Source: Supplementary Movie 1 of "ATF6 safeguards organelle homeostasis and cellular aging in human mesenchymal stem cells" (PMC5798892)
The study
ATF6 is a membrane-bound sensor of endoplasmic reticulum (ER) stress that can be cut to release a transcription factor. The authors remove the ATF6 gene from human embryonic stem cells with CRISPR/Cas9, differentiate edited and unedited cells into mesenchymal stem cells (hMSCs), and compare their organelles, gene expression and growth.

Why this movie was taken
It is the unedited control (ATF6+/+ hMSCs, derived from H9 embryonic stem cells), to be compared with a matching movie of ATF6−/− hMSCs. Cells were transiently transfected with KDEL-mCherry, a fluorescent marker of the ER, shown here in grey (brighter means more marker). Single panel, live imaging at 37 °C and 5% CO2 by TIRF structured-illumination microscopy, which excites only about the lowest 100 nm of the cell next to the coverslip. One frame per second, 200 frames; the printed clock runs from 0 to 199 s. Scale bar 3 µm. No drug or other treatment is mentioned.

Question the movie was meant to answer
How is the ER arranged in a living hMSC with normal ATF6, and how does this arrangement behave over a few minutes?

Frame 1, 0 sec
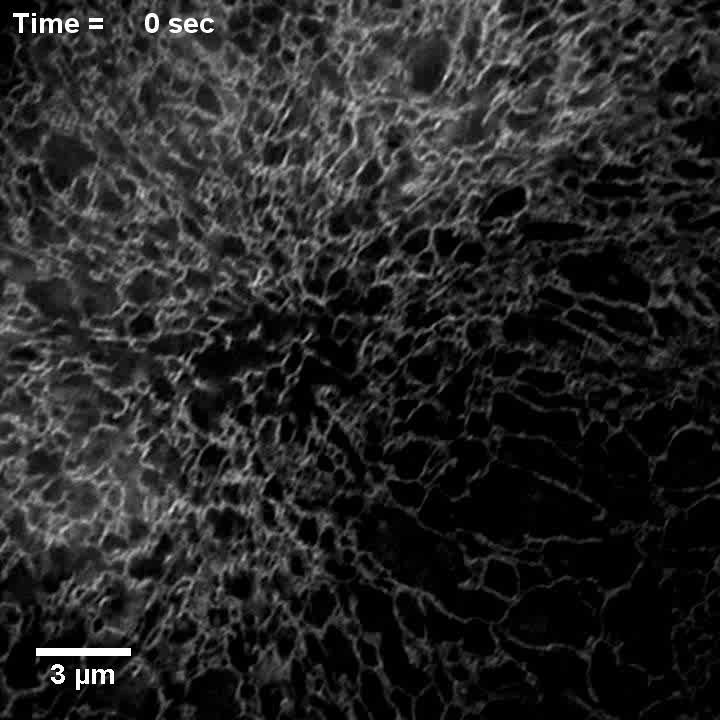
The ER of this unedited mesenchymal stem cell forms a finely branched network along the cell's underside, reported by KDEL-mCherry, a marker retained in the ER lumen. In animal cells generally, reticulons and REEPs curve ER membrane into tubules, atlastins fuse tubules at three-way junctions, and microtubules and their motors pull out new ones. Secretory and membrane proteins fold inside. When misfolded protein accumulates, ATF6 travels from the ER to the Golgi, where proteolysis frees its transcription-factor domain to raise chaperone and ER-associated degradation genes (PMC4954756). No stress is applied here, so the movie probes the basal layout and motion of an ER with ATF6 intact, as the reference for the knockout.

At the outset the network looks well extended and richly connected. Over much of the field, tubules enclose polygons mostly under 1 µm wide, typically about 0.4 µm, whereas toward one flank, probably thinner peripheral cytoplasm, long thin tubules join at three-way junctions around polygons of 2–3 µm and elongated gaps that reach roughly 4–6 µm. On the scale of whole meshes the tubules fan outward from a darker gap near the network's centre, as they would if drawn along radiating microtubules, which are unlabelled. Diffuse signal within the dense region may be flat cisternae or unresolved or slightly deeper ER. Dark gaps probably hold cytosol, adhesions or other organelles, though ER lying above the illuminated layer would also look absent. A single frame cannot yet show how dynamic the tubules are.

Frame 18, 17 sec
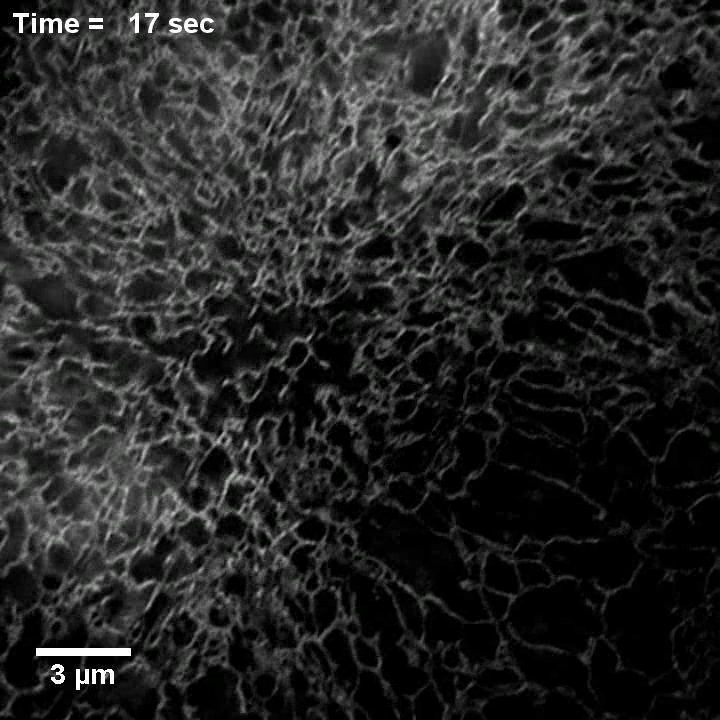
The ER is remodelling continuously while keeping its overall architecture: within 17 s many small meshes in the dense region have changed shape, yet the dense region and the sparse flank remain distinct. In the dense region a polygon clears and rounds to about 1 µm by 11 s and persists, as the strands around it shift or retract. Near the network's central gap, a narrow elongated mesh shortens into a small ring, beside a short, apparently blind-ended tubule.

Such changes fit junction sliding, ring closure and tubule retraction, probably driven by membrane tension and cytoskeletal motors, with atlastin fusing new contacts. Tubules dipping out of the thin illuminated layer could mimic breakage. In the sparse flank, several long tubules and three-way junctions hold their positions while neighbouring strands bend, suggesting local anchoring, perhaps to microtubules or plasma membrane contacts. Several large ER-poor gaps also persist, consistent with stable obstacles. ER continuity thus appears to be maintained through constant local rearrangement.

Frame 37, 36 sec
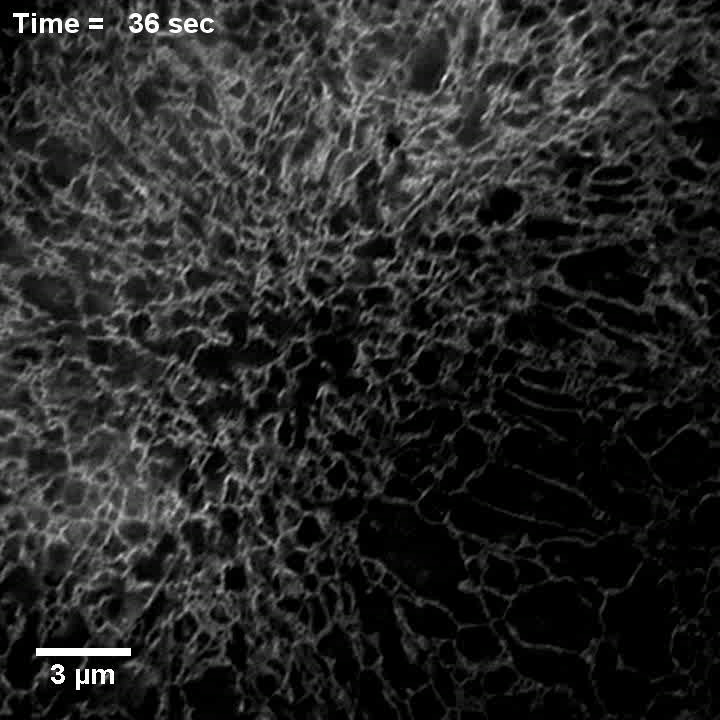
The ER is now adding and removing links while its regional layout holds. In the sparse flank, a long thin tubule comes to span an opening that looked empty at 17 s, running roughly parallel to the tubule already there. It is first seen at 18 s as a faint stretch along the middle of its course, lengthens toward both ends to about 3.5 µm within roughly 3 s, and then brightens until its inner end meets the network by about 38 s. Extension from a single tip should have started at one end, so an existing tubule settling into the illuminated layer is the likelier reading, with attachment of its ends following.

The dense region shows both kinds of change. A diamond-shaped mesh beside the central gap stays open through about 33 s, then has strands across it by 36 s. By 33 s, toward the upper border of the sparse flank, an elongated mesh has become a rounded opening just over 1 µm wide, with the strand inside it gone. Rounding is what membrane tension would produce once a cross-link is lost, though an organelle pushing in could do the same.

The small ring noted earlier persists despite changing shape, and the large flank polygons largely hold. The network thus keeps its extent and connectivity while individual links change within seconds.

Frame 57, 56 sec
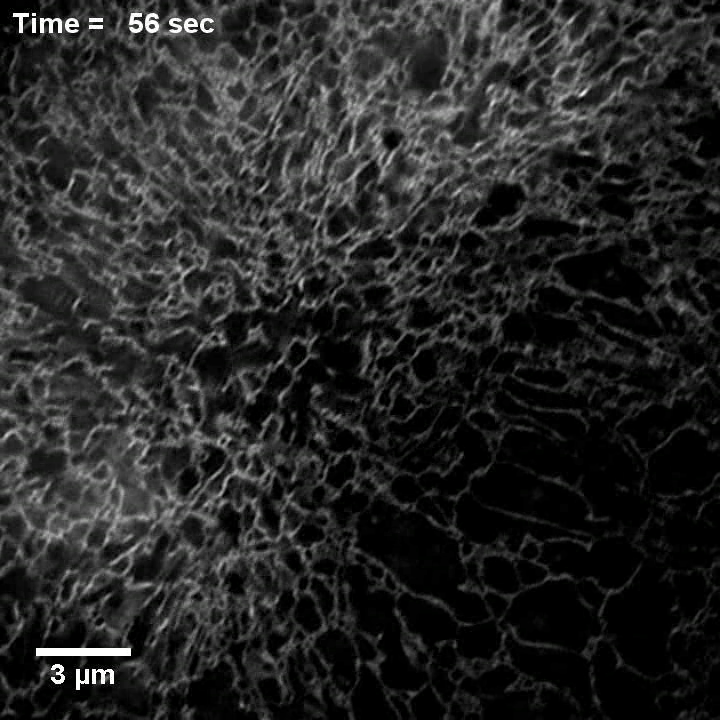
In the dense region, the ER is rebuilding its meshes and laying some tubules out along a common direction. A square mesh nearly 1 µm across, below the central gap, is open at 36 s, narrows from about 43 s and is largely crossed by strands at 56 s. Beside it, strands gather into a shallow arch more than 2 µm long at about 43–47 s, which is broken up by about 50–53 s. Nearby, from about 47–49 s, straight oblique tubules roughly 2 µm long become prominent where the ER had been short, irregular links. Their straightness suggests sliding along or pulling by microtubules, which are unlabelled here, although deeper tubules settling into the illuminated layer could look similar. Their shared direction is weaker evidence, because the finest detail is rendered along this same axis across much of the dense region, whatever the coarser layout.

The sparse flank changes less. Its two roughly parallel tubules persist, but the far end of one, until now a free tip, bends sharply toward the other and puts out a short side branch. The large polygons also endure, while the opening at the flank's upper border stays open but loses some of its roundness. Turnover thus appears faster where junctions are crowded, while the supporting flank framework outlasts it.

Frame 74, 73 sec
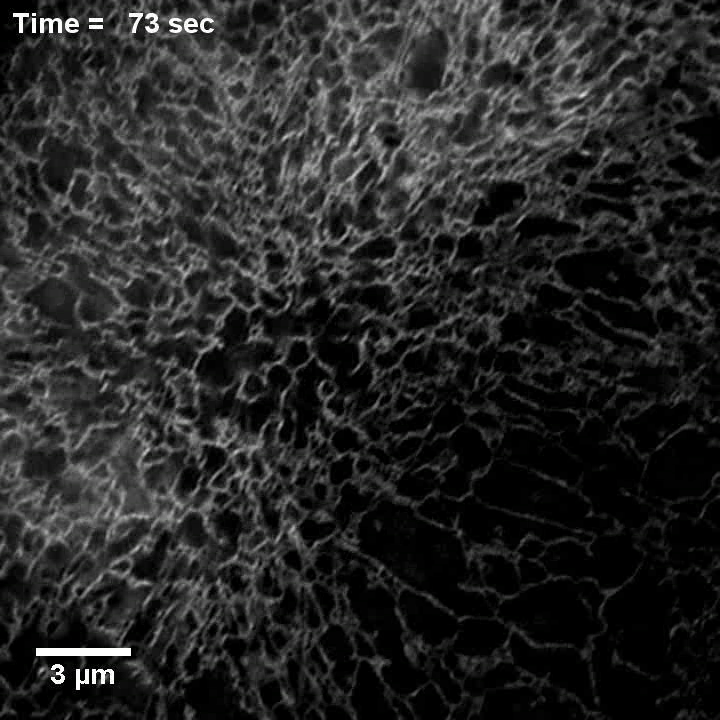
The ER is looping tubules into new small meshes beside the central gap, without extending its territory. Within the gap, a tubule outlines a ring just under 1 µm across at about 59 s, appears as an open C at 62–64 s, and is ring-like again by 70–73 s. Such a curled tubule could close by atlastin-mediated fusion, but one side briefly lifting out of the illuminated layer would look the same. Nearby, another tubule ends in a hook from about 62 s, which curls into a loop roughly half a micrometre across by 72–73 s, as a free tip bending back onto its own tubule would do. The neighbouring polygon persists.

The straight oblique tubules below the gap become shorter and more interrupted by 73 s, with open polygons among them, so those individual tubules were transient.

In the sparse flank, the two parallel tubules and the large polygons persist despite some bending, supporting the idea of local anchoring. Small loops are thus remade within seconds on a framework that has lasted over a minute.

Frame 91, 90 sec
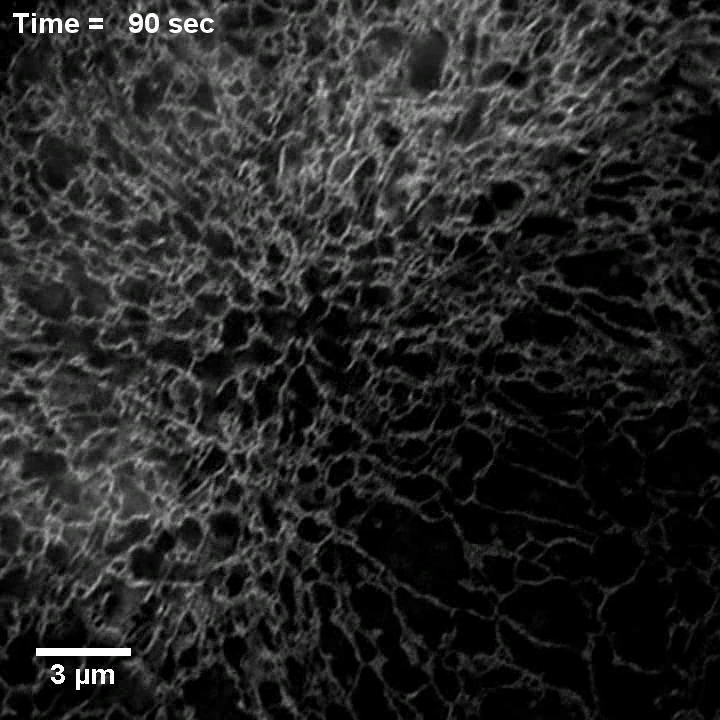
The ER is lining up straight tubules again where earlier ones had broken up. Below the central gap, a rounded mesh open at 73 s gains oblique strands within a few seconds, and by 84–90 s several straight, nearly parallel tubules, roughly 1–1.5 µm long, cross the site. Recurrence at the same place is compatible with a lasting guide such as a microtubule bundle, and equally with strands returning to the illuminated layer. The direction itself adds little, because it already prevailed here while the meshes were open and is also the axis along which fine detail is best rendered.

Beside the gap, the hooked tubule is no longer recognisable by about 79 s. The neighbouring polygon shrinks to a small mesh by 90 s, with two straight tubules diverging beneath it, as expected if tension draws its junctions together. The small ring keeps alternating between open and closed outlines, so either its closure was not a lasting fusion or one side keeps leaving the illuminated layer.

In the sparse flank, the two parallel tubules and the large polygons persist with slight bending. At the flank's upper border, a strand by 85–90 s divides the opening into a rounded part and a smaller lobe, so links form there too while the larger framework still outlives them.

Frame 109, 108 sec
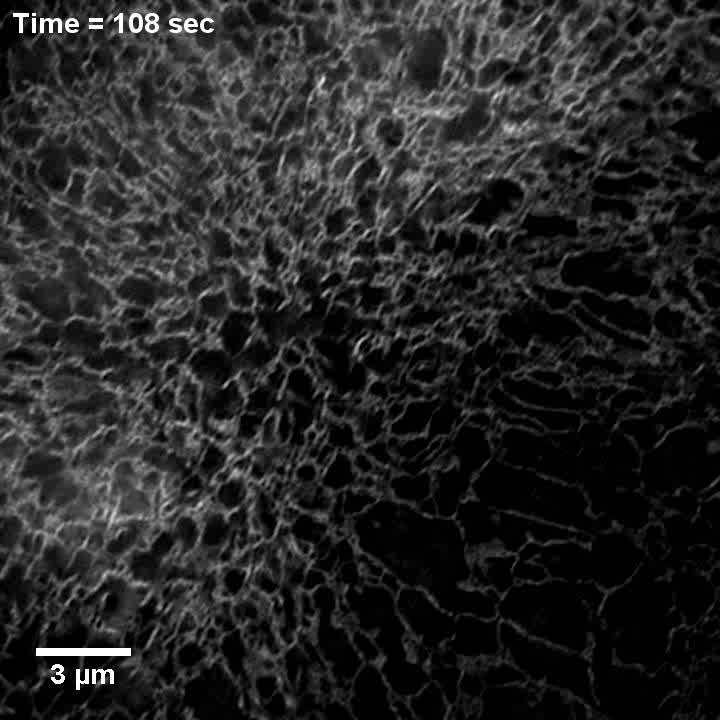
The ER is packing small closed meshes around the long tubules at the central gap, so local connectivity changes while the territory stays the same. The two straight tubules that diverged beneath the small mesh at 90 s remain recognisable to about 99 s. By 104–108 s a cluster of small polygons surrounds their meeting point, with only one of the two still clear. New cross-bridges fused by atlastin, or sliding junctions, could subdivide the space this way, although tubules settling into the illuminated layer remain possible.

Below the gap, the parallel oblique tubules shorten and break up from about 96 s, and irregular links and rounded openings occupy the site by 108 s. If a microtubule bundle lies there, ER attachment to it is apparently brief.

In the sparse flank, the two parallel tubules and most large polygons remain. At its upper border, however, the strand that divided the opening disappears at about 95–96 s, and the two parts merge into one irregular opening nearly 2 µm long. Loss of that cross-link, or its retreat from the illuminated layer, undoes the division within about ten seconds.

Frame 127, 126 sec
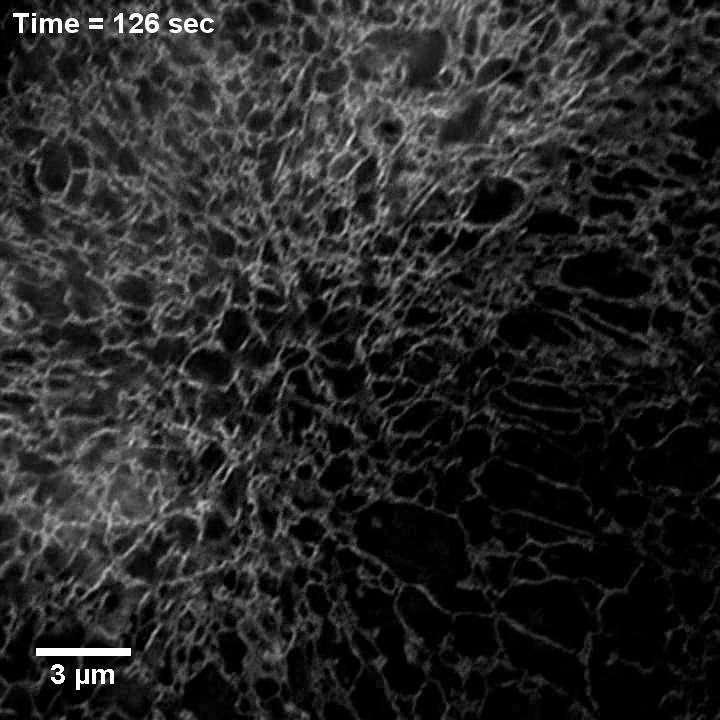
The ER is laying out longer, straighter tubules deeper in the dense region. Beyond the earlier alignment site, on the side away from the sparse flank, a straight segment about 1.5 µm long is already present at 114 s, and from about 117–120 s the short links and rounded meshes in line with it give way, leaving a single oblique tubule about 3.4 µm long that is still present at 126 s. The tubule thus seems to be assembled by adding to or straightening existing segments, under tension or along a cytoskeletal track, rather than by growth of one long tip, although part of it may have settled into the illuminated layer. From about 117–120 s a second, shallower strand crosses nearby, close to where a similar arch had lain earlier, so one shared axis cannot account for every alignment.

Elsewhere in the dense region, one mesh beside the central gap takes on a rounded outline from about 117 s and is about 1.6 µm wide by 126 s, as tension or an unlabelled organelle could produce. The central gap becomes more subdivided as strands bridge it.

The sparse flank keeps its paired tubules and largest polygons, and the opening at its upper border becomes smoothly rounded again by 126 s. New alignment thus again arises without regional reorganisation.

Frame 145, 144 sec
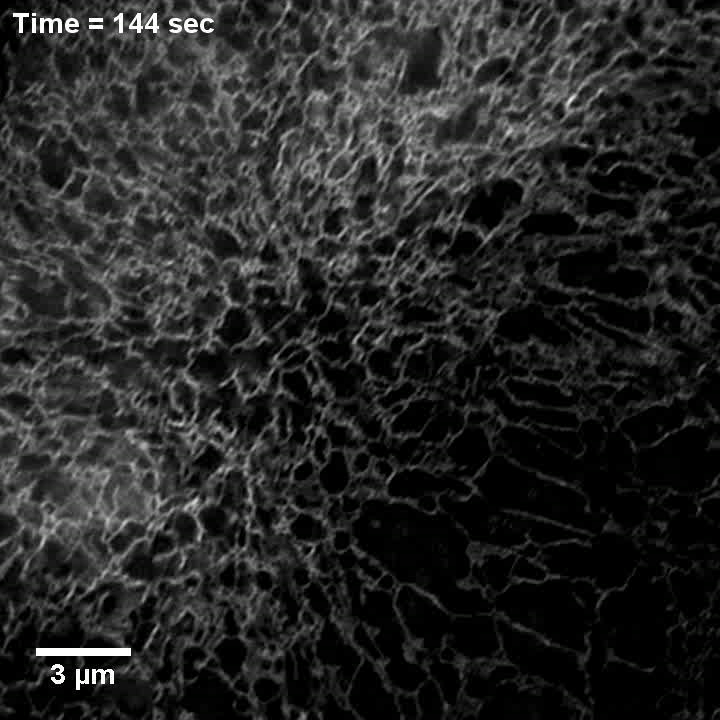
The ER is breaking the long straight tubule it had just laid out back into compact meshes. The tubule stays straight to about 134 s, then becomes kinked and segmented, and by 144 s rounded polygons just under 1 µm wide line its path, with strands still following much of its former course. Its segments probably became polygon edges as guidance or tension was lost and new cross-links formed, although parts may have left the illuminated layer. Nearer the central gap, short parallel strands are replaced from about 135 s by tubules converging on one area, as sliding junctions could produce.

Rounded openings yield too. The enlarged mesh in the dense region becomes angular by 144 s. At the flank's upper border, the opening that was smoothly outlined at 126 s has its lower wall drawn out to a point, where an oblique tubule joins it, from about 138 s. Pulling by that tubule would produce such a corner, and the repeated changes of shape weaken the idea that a rigid obstacle holds the opening.

Where the dense region meets the sparse flank, ER borders an elongated mesh about 2.5 µm long. Farther out, the paired tubules and largest polygons still persist.

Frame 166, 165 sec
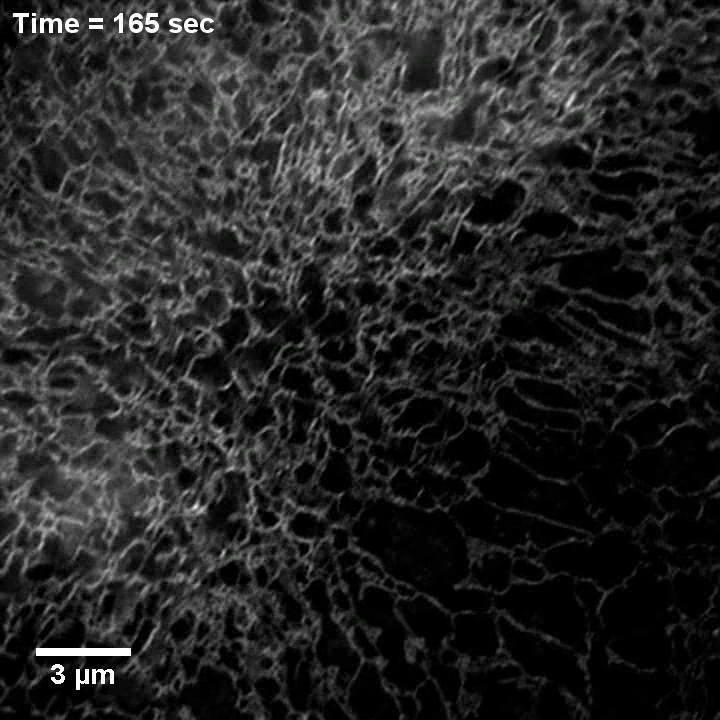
The ER is merging compact meshes at one site and subdividing larger ones elsewhere, so the overall layout holds. In the dense region, two neighbouring rounded meshes, each just under 1 µm wide, lose their shared outline by about 154 s. Beside them an elongated opening forms under an arched tubule and lasts to 165 s, as loss of a cross-link and junction sliding would produce. Within the nearby diffuse signal, curved tubules border narrow, slot-like openings that become clearer, possibly a fenestrated cisterna or stacked tubules near the edge of the illuminated layer.

The 2.5 µm mesh at the flank's border is now crossed by strands, probably new links that subdivide it. In the flank, the paired tubules persist. The upper one still bends down toward the lower one and ends as a free tip nearly 1 µm short of it, its descending part only fainter by 165 s, while the lower one reaches more clearly toward the dense region. Below them, the small closed oval keeps its place among changing strands. The flank is therefore remodelling some connections too, while its largest polygon keeps its position.

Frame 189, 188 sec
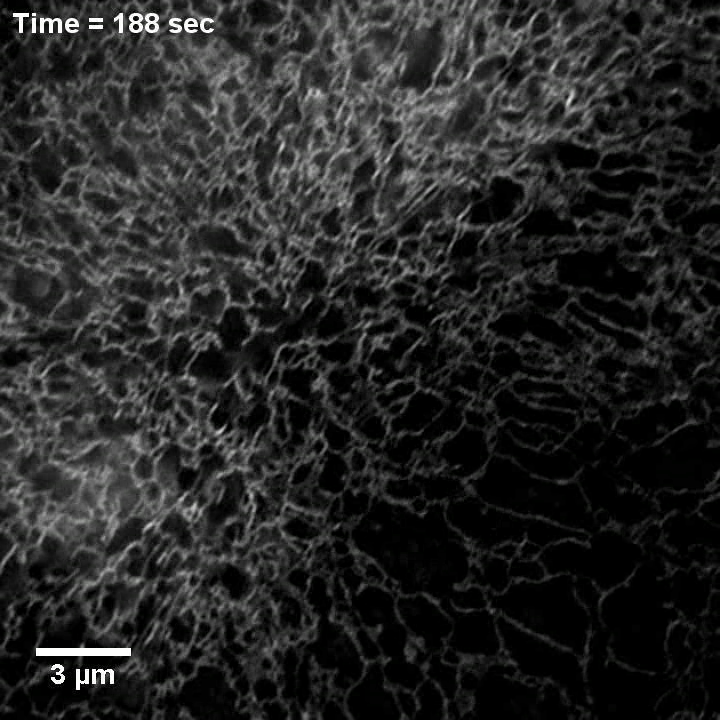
The ER is filling one edge of the dense region with straight tubules while opening meshes next to it. Below the diffuse patch, compact meshes give way from about 176–180 s to short, straight oblique tubules, which are prominent by 188 s. They could follow microtubules, though deeper strands may have settled into the illuminated layer, and their direction is again the one in which fine detail is best rendered. At the patch's border, a polygon roughly 0.7–0.9 µm wide becomes clear by about 176 s and persists to 188 s, with a smaller, less stable mesh beside it, and the patch's slot-like openings also remain. Toward the central gap, an opening widens to over 1 µm by about 176 s and persists, probably as cross-links are lost and junctions slide.

The flank exchanges a link within its long-lived framework. A tubule that reached the side of a squarish polygon switches its attachment between about 172 and 180 s, closing a new oval about 1.6 µm across and leaving the polygon's upper strand with a free end. Junction sliding or detachment and refusion would both do this. The paired tubules keep their course, the upper one still ending short of the lower, and closely spaced strands lie above the pair. The largest polygon persists, so after three minutes of constant rewiring the ER still has its dense and sparse territories.

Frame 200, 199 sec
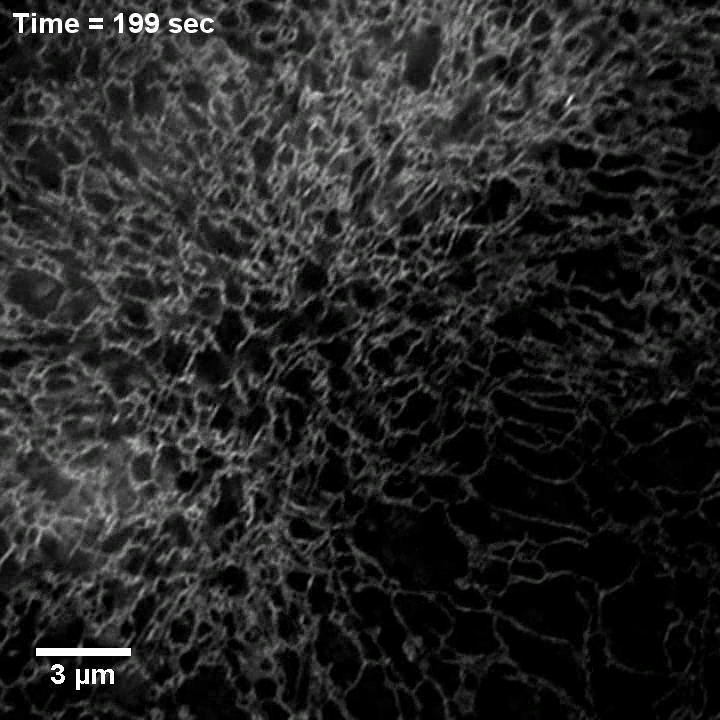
The ER ends the movie still exchanging local links within an arrangement it has kept for more than three minutes. At the diffuse patch's border, the polygon that appeared earlier stays just under 1 µm wide and well outlined to 199 s, so it has outlasted most small meshes of the dense region. Toward the central gap, strands close over the upper part of one dark opening from about 190 s, shrinking it from over 1 µm to about 0.7 µm, while its neighbour keeps its place. Junction sliding or a new link could do this, as could a strand settling into the illuminated layer. The oblique tubules below the patch are less regular by 199 s, so this arrangement too appears brief.

In the flank, the largest polygon and the new oval persist, and the strand left with a free end reaches the oval's wall again by about 196 s, so that lost connection is restored within roughly 15 s.

With ATF6 intact, this ER thus combines second-scale rewiring with a stable regional layout. Only the knockout movie can show whether either feature depends on ATF6.

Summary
In this unedited hMSC, the ER lumen marked by KDEL-mCherry forms a continuous-looking network along the cell's underside. Small meshes crowd one territory, while long tubules and three-way junctions frame wider openings in a sparse flank, and on the scale of whole meshes the tubules fan out around a central gap. This layout lasts from 0 to 199 s as local links change within seconds. Meshes open, round up or become crossed by strands (11–56 s). A small ring beside the central gap alternates between open and closed outlines (59–90 s). Straight oblique tubules become prominent and break up repeatedly (about 47–73, 79–108, 114–144 and 176–199 s), although the direction they share prevails throughout. The flank changes more slowly: after 40 s, tubule traces still overlap by about 0.47 on a chance-corrected scale, against about 0.3 in much of the dense region. Its largest polygon endures, as do its paired tubules once the second becomes visible at about 18 s, while a nearby tubule switches its attachment by 180 s and the freed strand reconnects by 196 s. In animal cells generally, curvature proteins, atlastins, microtubule motors and membrane tension produce such a balance. None is labelled here, and movement through the thin illuminated layer can mimic gain or loss of a tubule, as it probably did at 18 s.

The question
This movie answers the question clearly in descriptive terms for one cell's basal ER, but only partly for hMSCs with normal ATF6. The ER is a well-extended, interconnected tubular network with a dense and a sparse territory (0 s), and it keeps that layout through 56, 108, 144 and 199 s. Within it, meshes and links remodel over seconds, as the rounding by 11 s and the breakup of a 3.4 µm tubule between about 134 and 144 s show. No overall collapse, fragmentation or retreat is visible. The frames do not reveal ER above the illuminated layer, variation between cells, or ATF6 activity. Whether ATF6 maintains this behaviour requires the knockout movie and replicate cells.

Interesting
1. Mesh-scale tubule directions radiate from the central gap, equally early and late. A microtubule array centred nearby could impose this. The fan is fairly certain, the cause is a guess. The oblique direction of the finest parallel strands is not good evidence for tracks, because the reconstruction favours that axis. Imaging ER with labelled microtubules, then adding low-dose nocodazole, would test the idea.

2. Flank tubules outlast the crowded meshes. Anchoring, or simply fewer neighbours to collide and fuse with, could explain this. I am fairly confident of the difference, though crowded meshes are harder to track. Junction tracking with a plasma-membrane contact marker such as E-Syt1, before and after E-Syt depletion, would separate the two.

3. Some patches in the dense region stay free of resolved tubules from 0 to 199 s, but they differ. Two larger grey patches stay far brighter inside than the flank's empty gaps, so out-of-focus ER probably lies above them. Several smaller ones, about 0.5–0.7 µm wide near the central gap, are nearly as dark as those gaps. Adhesions or a raised membrane could explain the first kind and organelles the second. Their persistence is fairly secure, their identities are guesses. Co-imaging paxillin and LAMP1 with volumetric imaging would test this.

